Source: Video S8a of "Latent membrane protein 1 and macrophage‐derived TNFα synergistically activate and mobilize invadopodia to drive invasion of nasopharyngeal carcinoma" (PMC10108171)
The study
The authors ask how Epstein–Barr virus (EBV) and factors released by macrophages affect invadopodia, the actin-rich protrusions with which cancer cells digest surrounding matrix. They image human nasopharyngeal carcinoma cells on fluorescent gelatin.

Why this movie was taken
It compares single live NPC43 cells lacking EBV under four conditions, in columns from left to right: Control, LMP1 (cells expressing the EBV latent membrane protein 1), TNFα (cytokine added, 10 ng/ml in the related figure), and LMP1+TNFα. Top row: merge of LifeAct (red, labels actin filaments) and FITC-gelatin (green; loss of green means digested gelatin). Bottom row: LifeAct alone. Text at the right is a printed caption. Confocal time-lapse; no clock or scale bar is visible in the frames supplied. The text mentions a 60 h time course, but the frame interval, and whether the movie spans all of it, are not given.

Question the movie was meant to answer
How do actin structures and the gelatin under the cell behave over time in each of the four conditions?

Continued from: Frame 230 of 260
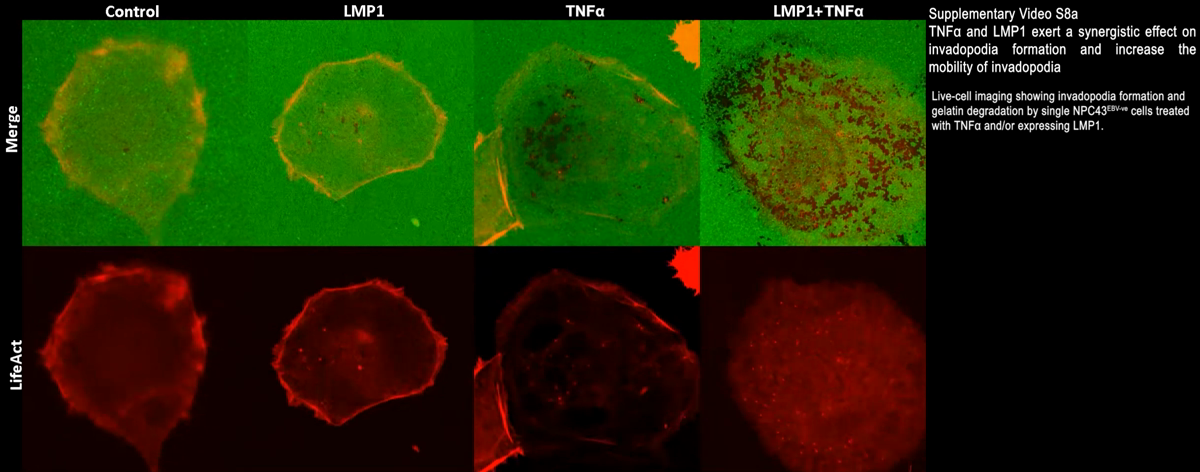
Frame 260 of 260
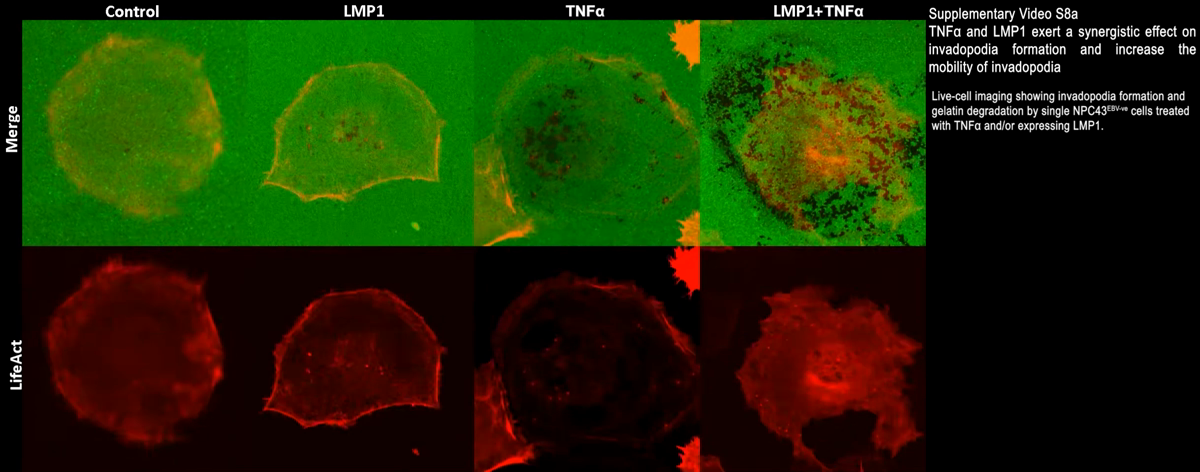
The doubly treated cell switches from spreading to contraction and partial detachment. A bright LifeAct patch ignites near its lower side, elongates into a bar and ends as an arc around the cell centre, probably a large Arp2/3 assembly or a contractile actomyosin structure. Its margin then turns ragged, and a gap opens through the lower lamella and widens, baring heavily pitted gelatin with no actin above it. The total digested area stops growing, so invasion stalls as the cell pulls in. Digestion may have removed the ligand its adhesions held, though contraction alone could tear a thin lamella. Fewer dots remain distinct.

The LMP1 cell speeds up its digestion: dark specks beneath its central dots roughly double in number and more than double in area, and they persist, though far sparser and later than in the doubly treated cell. Its lower edge pulls concave between two pointed corners.

The TNFα cell rounds and its interior actin quiets over the same central digested area, but the pits beneath its upper flank double, some with LifeAct puncta over them, so its newest digestion is at the margin. The control rounds, still without puncta; the thin tail beneath its lower end, probably the neighbour's, withdraws midway. The ranking fits cooperation between LMP1 and TNFα, but single cells cannot prove synergy.

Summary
Invadopodia couple local actin assembly to matrix digestion. LifeAct reports their current actin, while lost FITC-gelatin keeps a lasting record. With no clock, times are frame numbers, and about one frame in five repeats the one before. The control cell ruffled throughout, overlapped by a slender neighbour from about frame 73, and built no clear ventral puncta or pits. The LMP1 cell repeatedly changed shape and carried sparse actin dots from frame 1; its first lasting pit appeared only at about frame 155, and pits reached six by frame 230 and about eleven by the end. The TNFα cell began to digest in rings around its long-lived central puncta by frame 30, while transient actin bursts and waves swept past them, mainly at frames 20–103; a second set of pits opened beneath its spreading margin from about frame 210. The LMP1+TNFα cell began with dozens of central dots over faint specks that were clear by frame 11. That central field stopped growing by about frame 35, and digestion then moved outward (41–103), fastest at 103–170, merging into patches. Digested gelatin covered about 2% of its field at frame 30, 8% at 127 and a steady 19% from 230, part of it made by neighbours. The cell then withdrew from pitted gelatin and partly detached. Probably many short-lived or moving cores delivered MT1-MMP to successive sites; the protease was not imaged.

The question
Mostly answered for these cells. The control shows no invadopodia or new digestion; LMP1 gives sparse dots and late, limited digestion; TNFα gives stationary, long-lived puncta with mostly local digestion, extended late to the margin; LMP1+TNFα gives many widespread dots and by far the most gelatin loss. This fits cooperation, but one cell per condition cannot establish the synergy stated in the caption. Greater mobility is supported: in the magnified companion movie (S8b), dots of the doubly treated cell shift roughly two to three times farther over the same number of frames than those of the TNFα cell, and often sit at the rim of a growing pit, whereas TNFα puncta stay inside theirs. Some identity swaps between dots remain possible, and transport by the migrating cell may contribute. Some holes near the neighbours were already there at frame 1 and grew under cells other than the one followed.

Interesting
First, the TNFα cell fires recurrent actin waves while its puncta persist and digest. It may run an excitable Arp2/3 network separate from its invadopodia. I am fairly confident of the waves, but not that TNFα causes them. Image many cells before and after TNFα, with PI3K reporters and Arp2/3 or PI3K inhibition.

Second, the LMP1 cell carries dots for about 150 frames before the first visible pit, whereas TNFα puncta digest by frame 30. Protease delivery, rather than core assembly, could be limiting, although some dots may be adhesions. Confidence is moderate for the delay and low for the cause, since another LMP1 cell of the study (S6) carries a dense central cluster throughout. Co-image Tks5, paxillin and surface MT1-MMP, and test whether TNFα shortens the delay.

Third, the doubly treated cell tears its lower lamella over heavily pitted gelatin, just as its digestion stops growing. Digestion may remove its own adhesive footing, but contraction, phototoxicity or ill health could do the same. The gap is clear; its cause is uncertain. Compare MT1-MMP inhibition, myosin inhibition and crosslinked gelatin while imaging adhesions and a viability marker.

